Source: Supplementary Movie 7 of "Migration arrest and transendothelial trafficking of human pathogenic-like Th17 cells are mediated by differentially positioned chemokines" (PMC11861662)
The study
The authors sort human blood CD4+ T cells into subgroups by their surface chemokine receptors CCR6 and CCR2, perfuse them over monolayers of cytokine-activated human endothelial cells in flow chambers, and test how chemokine receptors affect the T cells' behaviour there.

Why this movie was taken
It is the treated half of a pair; Supplementary Movie 6 is the control. The T cells are CCR6-CCR2- CD4+ cells from a healthy donor, pre-incubated for 3 h with pertussis toxin (1 µg/mL), which inhibits Gi/o proteins, the main carriers of chemokine receptor signals. The layer is human umbilical vein endothelial cells (HUVECs) activated with TNF-α. Single panel, grey-scale DIC, 20x objective, no fluorescent marker. By the stated protocol, shear stress is 0.75 dyne/cm2 for 4 min, then 3 dyne/cm2 for 16 min. The printed clock runs from 0 to about 20 min; the 99 frames of this file are about 12 s apart on average. Scale bar 50 µm. Flow direction is not stated.

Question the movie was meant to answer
How do these T cells interact with the endothelial layer under flow when Gi/o signalling is blocked?

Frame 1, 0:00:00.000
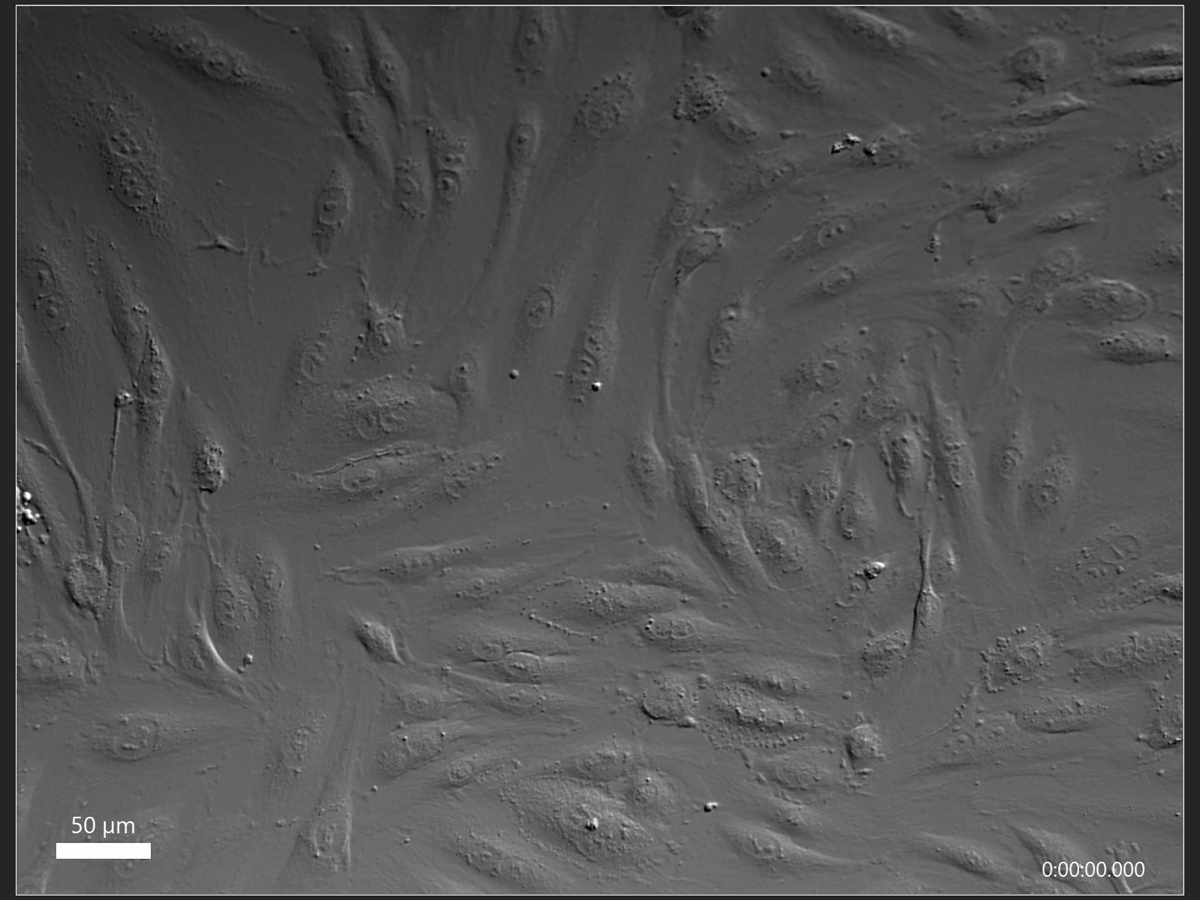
This is a model of an inflamed vessel wall: a HUVEC monolayer over which CD4+ T cells will flow. From other work, TNF-α makes endothelium display E-selectin, VCAM-1 and more ICAM-1, and present chemokines on its surface. Selectins and VCAM-1 catch T cells from flow and let them roll. Chemokine receptors, signalling through Gi, then switch the integrins LFA-1 and VLA-4 to high affinity, so the cells arrest, flatten, crawl and may squeeze through the layer. Pertussis toxin ADP-ribosylates Gαi and uncouples it from those receptors, while leaving the adhesion molecules in place. The test is therefore which steps survive: capture and rolling should need Gi least, firm arrest and transmigration most.

At time zero the endothelium appears to be alone. The HUVECs are spread and largely continuous, with oval nuclei, clear nucleoli and granular cytoplasm around them. Many are spindle-shaped and lie in swirls rather than along one axis, which fits TNF-α activation and culture without prolonged flow. I see no convincing T cells, which would be rounded bodies roughly 7–10 µm across; the few small refractile particles are probably debris or dying endothelial fragments. Cells that appear later can therefore be counted as newly captured from the stream.

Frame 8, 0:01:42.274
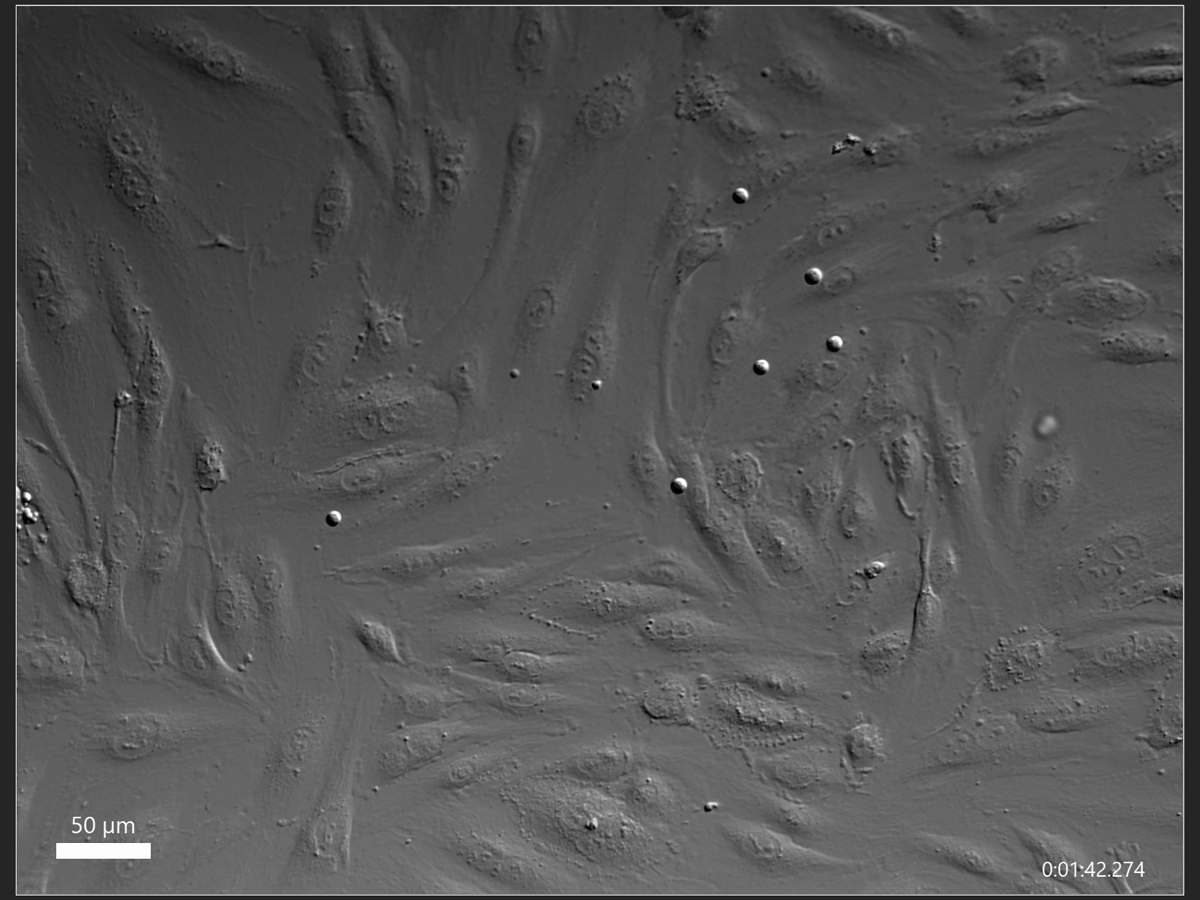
T cells are now arriving, and the activated endothelium captures them without holding them in place. Six sharply focused, round cells about 8 µm across lie on the HUVECs. None of those seen near 30 or 60 s is still at its spot, so the population is turning over. One cell over the left-centre endothelium can probably be followed from 1:13, advancing about 20 µm per 15 s, or roughly 1.5 µm/s. A free cell near the wall at 0.75 dyne/cm² should travel at hundreds of µm/s, so bonds must be braking it: this is rolling. Smeared cells are probably moving faster, loosely tethered or unbound. The trackable motion is leftward, suggesting the flow direction.

Short-lived selectin or VLA-4–VCAM-1 bonds, forming ahead and breaking behind, would explain this; neither needs Gi for capture. No T cell has flattened or polarised. That fits blocked integrin activation, but the phase is early, and CCR6-CCR2- cells may arrest poorly even untreated.

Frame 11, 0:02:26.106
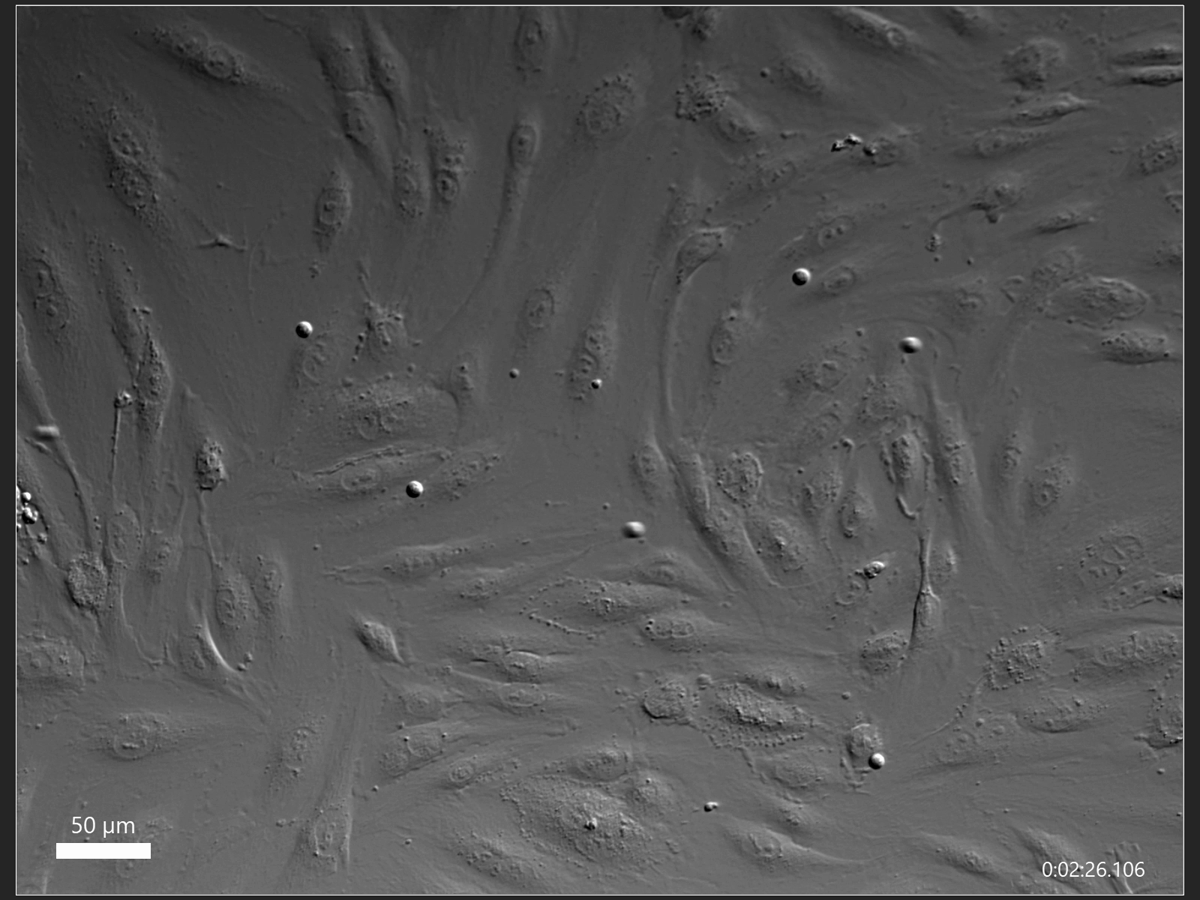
The endothelium is still catching and braking T cells, but its grip varies widely and few stay long. Of the six sharp cells at 1:42, one remains identifiable: beside a HUVEC nucleus, it creeps only about 7 µm in 44 s (0.15 µm/s), so "without holding them in place" was slightly too strong. Two newer cells travel the same way at roughly 1–2 µm/s, supporting that direction as downstream. The cell followed earlier slows to about 0.3 µm/s, then is gone from its spot by 2:11, so slowing did not become lasting arrest.

These differences probably reflect how many selectin or VLA-4–VCAM-1 bonds each cell holds and local ligand density on the HUVECs. The creeping cell's speed overlaps that of T cell crawling, but it stays round and drifts downstream, so very slow rolling is likelier. No cell visibly spreads, polarises or transmigrates, consistent with missing Gi-driven integrin activation, though only the control can show that.

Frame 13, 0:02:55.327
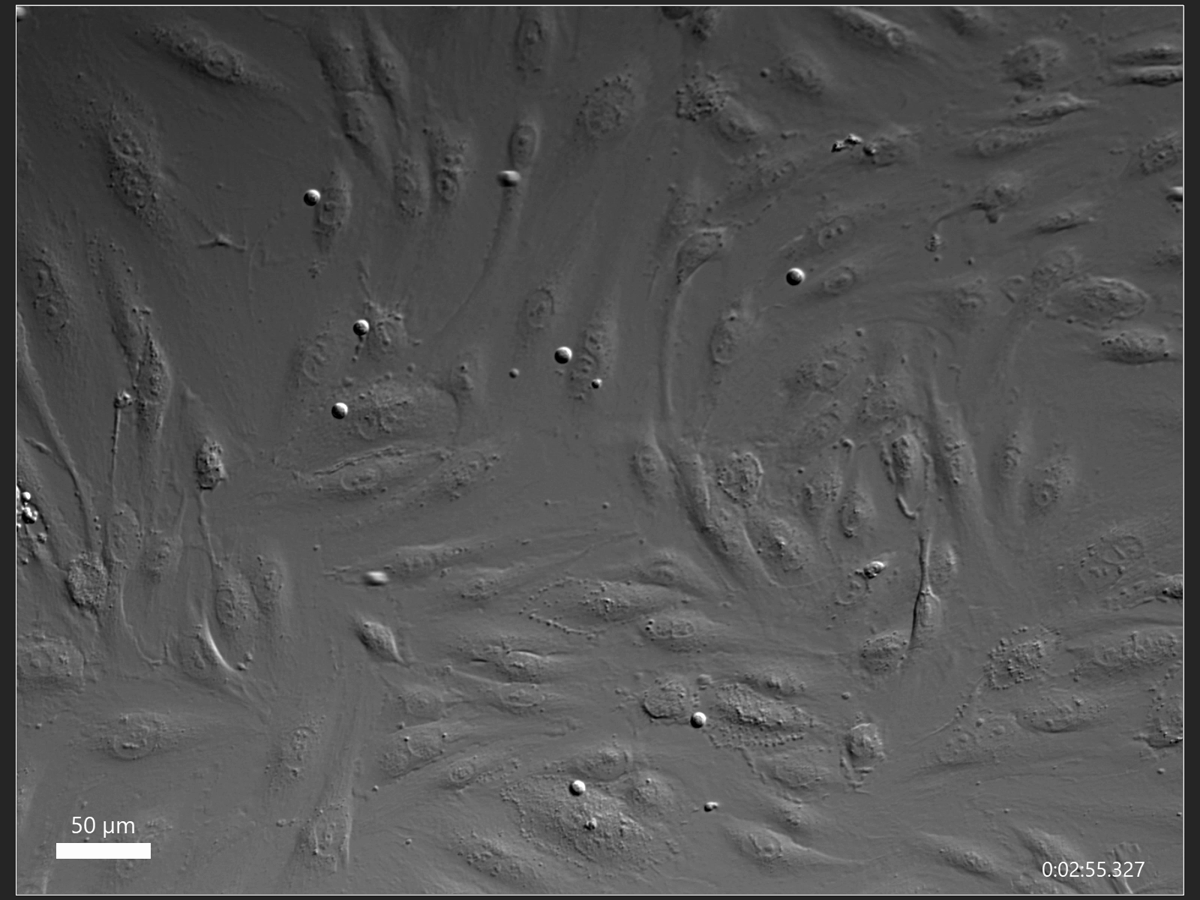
The endothelium keeps catching and releasing T cells, and capture roughly balances loss. Seven sharp, round cells now sit on the HUVECs, but only one can be followed with confidence: the slow creeper beside the HUVEC nucleus. It moves another 3 µm downstream in 29 s (about 0.1 µm/s), still round, so it is nearly stopped but has not spread or polarised.

Another cell, lower in the field, creeps about 6 µm downstream over the first 15 s, then is gone from its spot. Its bonds probably failed abruptly rather than maturing into arrest. A third probably crosses 180 µm at 6–7 µm/s, although identity across 15 s gaps is uncertain. If so, it rolls faster than those measured earlier, probably on fewer or shorter-lived bonds.

Capture thus persists after toxin treatment, as expected if selectins and resting VLA-4 suffice. Poor stabilisation fits absent Gi-driven integrin activation, but residual LFA-1 or VLA-4 adhesion could explain the creeper.

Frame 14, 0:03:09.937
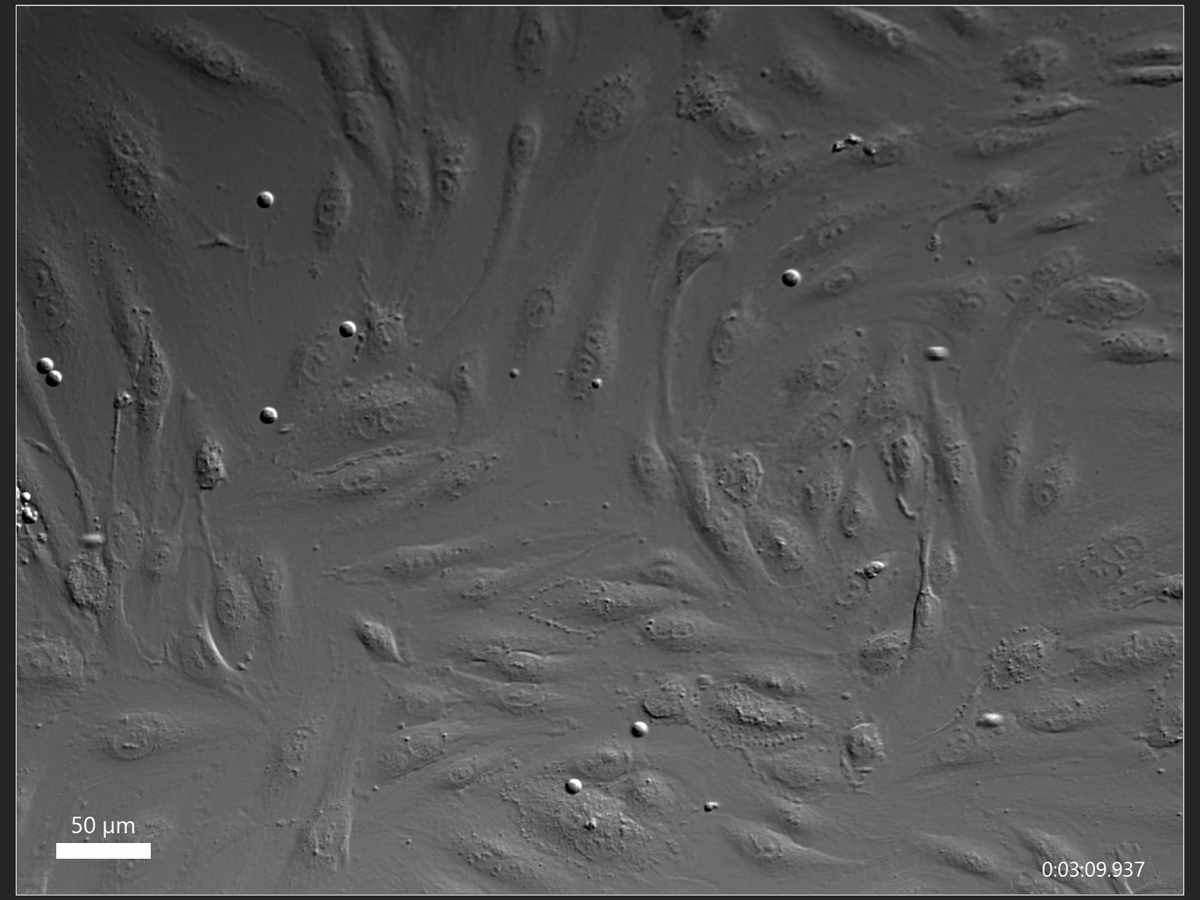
The endothelium now has most of its captured T cells rolling continuously, at speeds spread over about twentyfold. Six of the seven round cells seen at 2:55 have plausible matches here, all displaced the same way, which strengthens the case that this is downstream. Three cells advance about 25–38 µm in 14.6 s (1.7–2.6 µm/s), one about 8 µm (0.5 µm/s), and two only about 2 µm (0.13 µm/s), probably including the earlier creeper. The seventh is gone from its spot, either released or rolled beyond recognition. Such a range under one shear probably reflects differences in bond number and local ligand density.

Two touching round cells have appeared near the downstream edge. One may have helped tether the other, through L-selectin binding PSGL-1, or they may simply have met.

All eight sharp cells remain round, with none spread or polarised. Rolling therefore persists after toxin treatment, and slow rolling still has not visibly become firm arrest.

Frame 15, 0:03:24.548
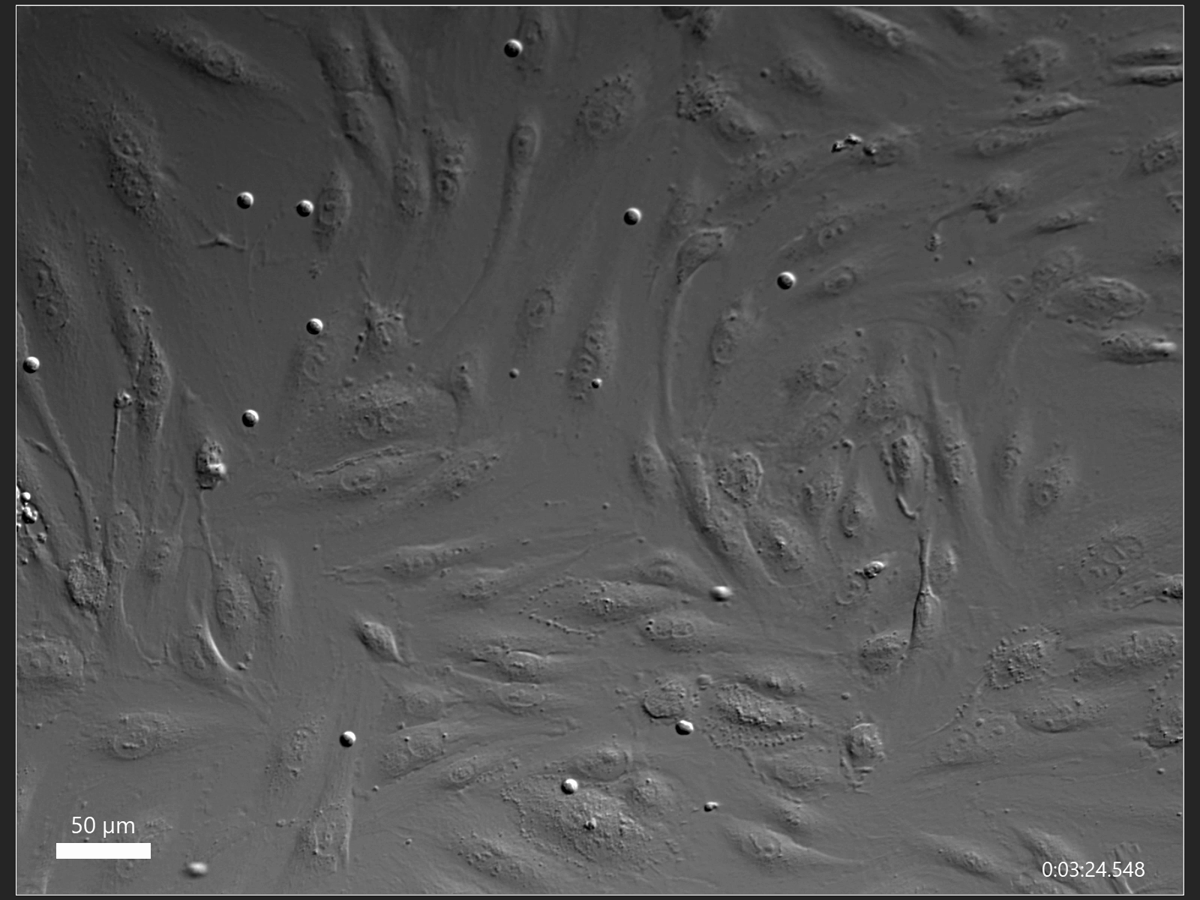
The endothelium is now gaining T cells faster than it loses them: round, sharply focused cells rise from eight to eleven, so the rough balance inferred at 2:55 no longer holds. Capture under low shear therefore continues after toxin treatment. Most held cells keep rolling: four near the downstream side advance about 8–18 µm in 14.6 s (0.5–1.2 µm/s). The two slow cells move only about 2–3 µm (0.13–0.2 µm/s), so slow travel persists across consecutive intervals. Their bonds are probably more numerous or last longer, through either the cell's own receptors or the local endothelial ligands.

The touching pair near the downstream edge has come apart. One cell remains alone, about 8 µm downstream at most; the other has left view or detached, so the contact was brief, more like a chance meeting than stable clustering.

All eleven stay round, with no visible spreading or polarisation. Still, they have yet to face the higher shear, due by protocol at 4 min, which will test these bonds harder.

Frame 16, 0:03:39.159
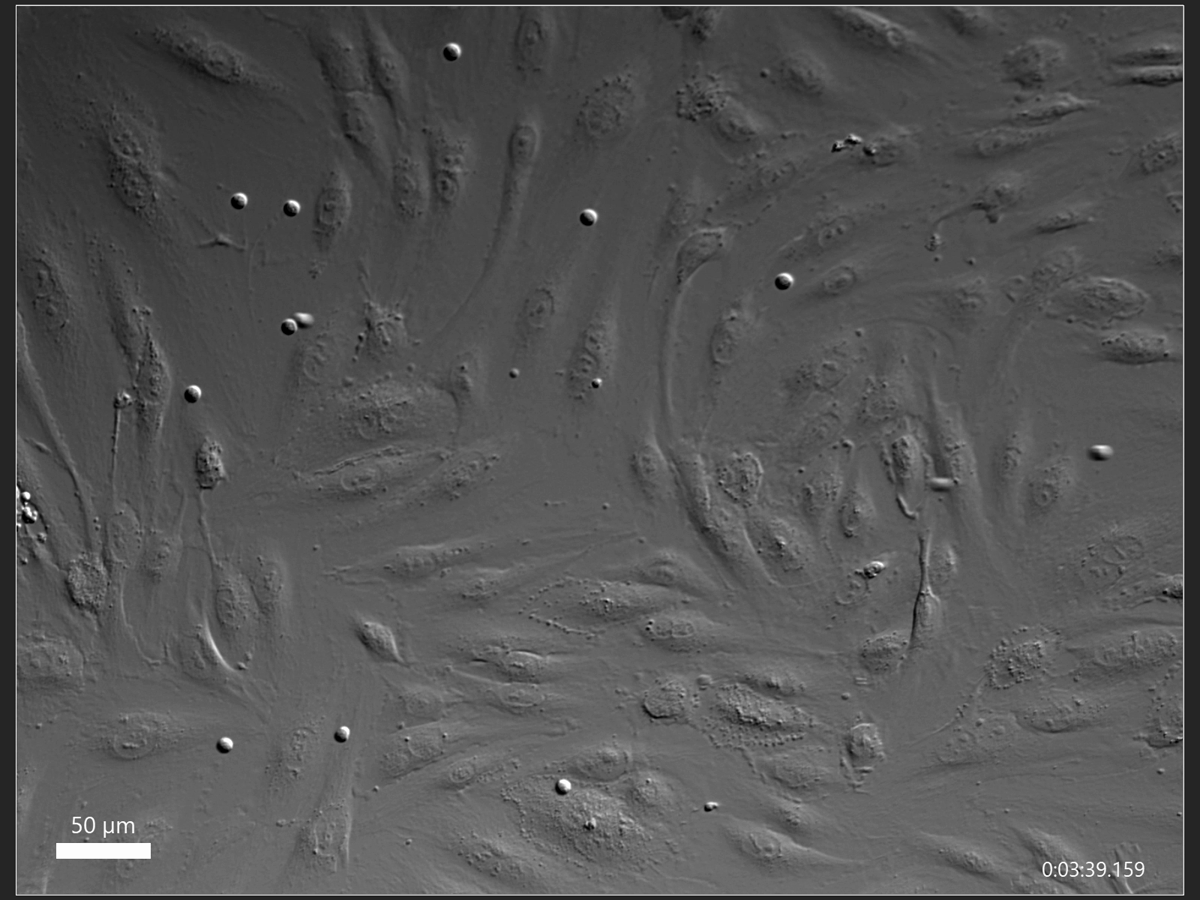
The endothelium still brakes its captured T cells without fixing them in place, and net gain has paused: ten sharp, round cells now, against eleven. Nine have plausible matches, all displaced downstream. Four creep about 1–4 µm in 14.6 s (0.1–0.3 µm/s), two roll at roughly 0.5–1 µm/s, and three at 1.6–2.2 µm/s. Slow travel is thus not confined to the two earlier cells, though none of the four has spread or polarised. More or longer-lived bonds could explain this without Gi-driven arrest.

One of the fastest probably also shifts about 13 µm sideways. If it is the same cell, uneven endothelial height or patchy ligand may have deflected it. The most downstream cell has probably rolled out of view, and another has left its spot beside the lower HUVECs, while a round cell further downstream may be that one or newly caught. A smeared, faster cell lies beside a roller, so secondary capture is possible, but a passing encounter fits equally well.

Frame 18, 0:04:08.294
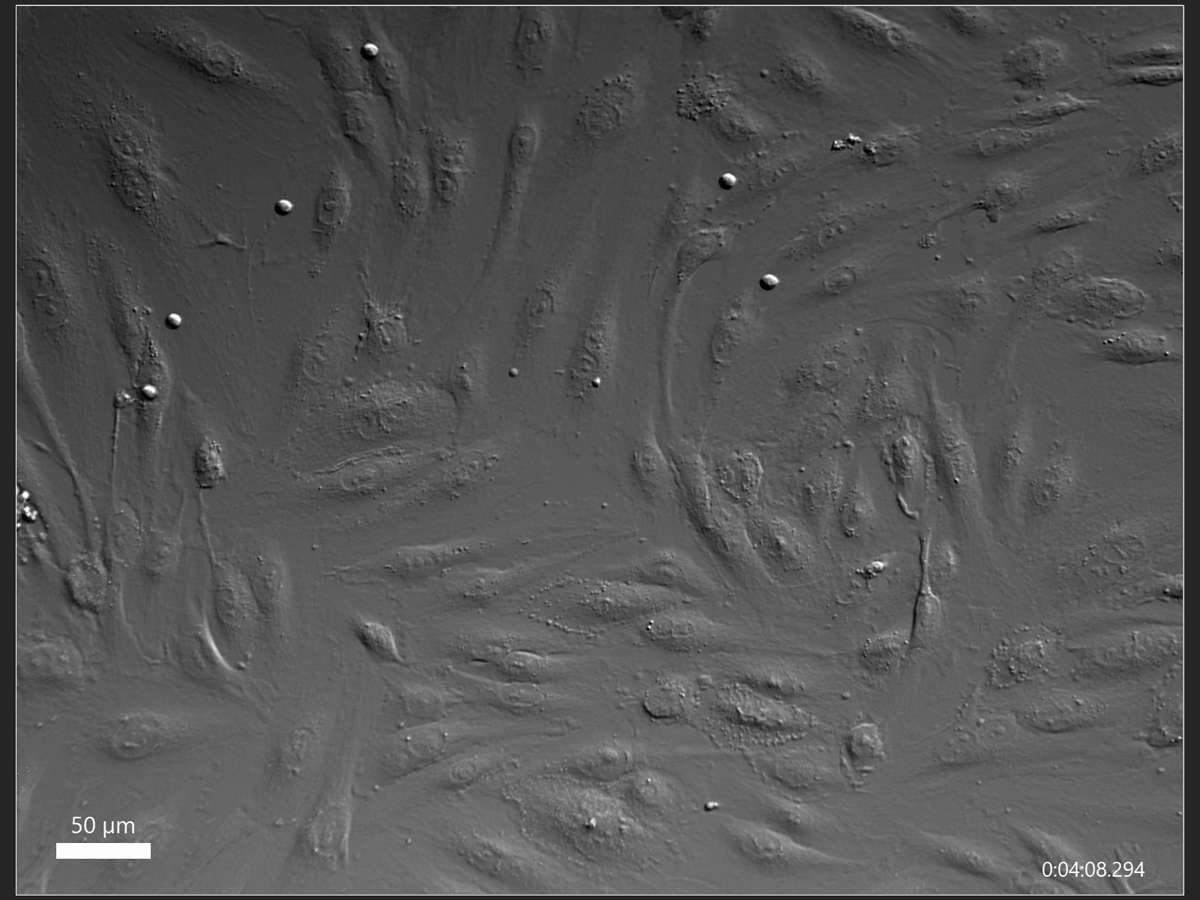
The endothelium's grip on its T cells weakens just as the protocol's fourfold shear increase is due at 4 min. From 3:39 to 3:54 sharp round cells fall only from ten to nine, but by 4:08 just six remain, five matching earlier cells and one new. All five speed up: the two slowest go from under 0.1 to about 0.2 and 0.5 µm/s, two others from 1.2 to 1.7 and 0.5 to 1.1, and one probably from 0.8 to 3.5.

Higher drag loads each bond harder and shortens its life, so cells roll faster or detach. Two cells creeping at about 0.2 µm/s have left their spots, so slow movement was not firm arrest. Most of the five still move under 2 µm/s, so bonds still brake them; new bonds forming as others break would explain this.

All six stay roundish, with no clear spreading or polarisation. That fits integrins lacking Gi-driven activation, but the step could loosen untreated rollers too.

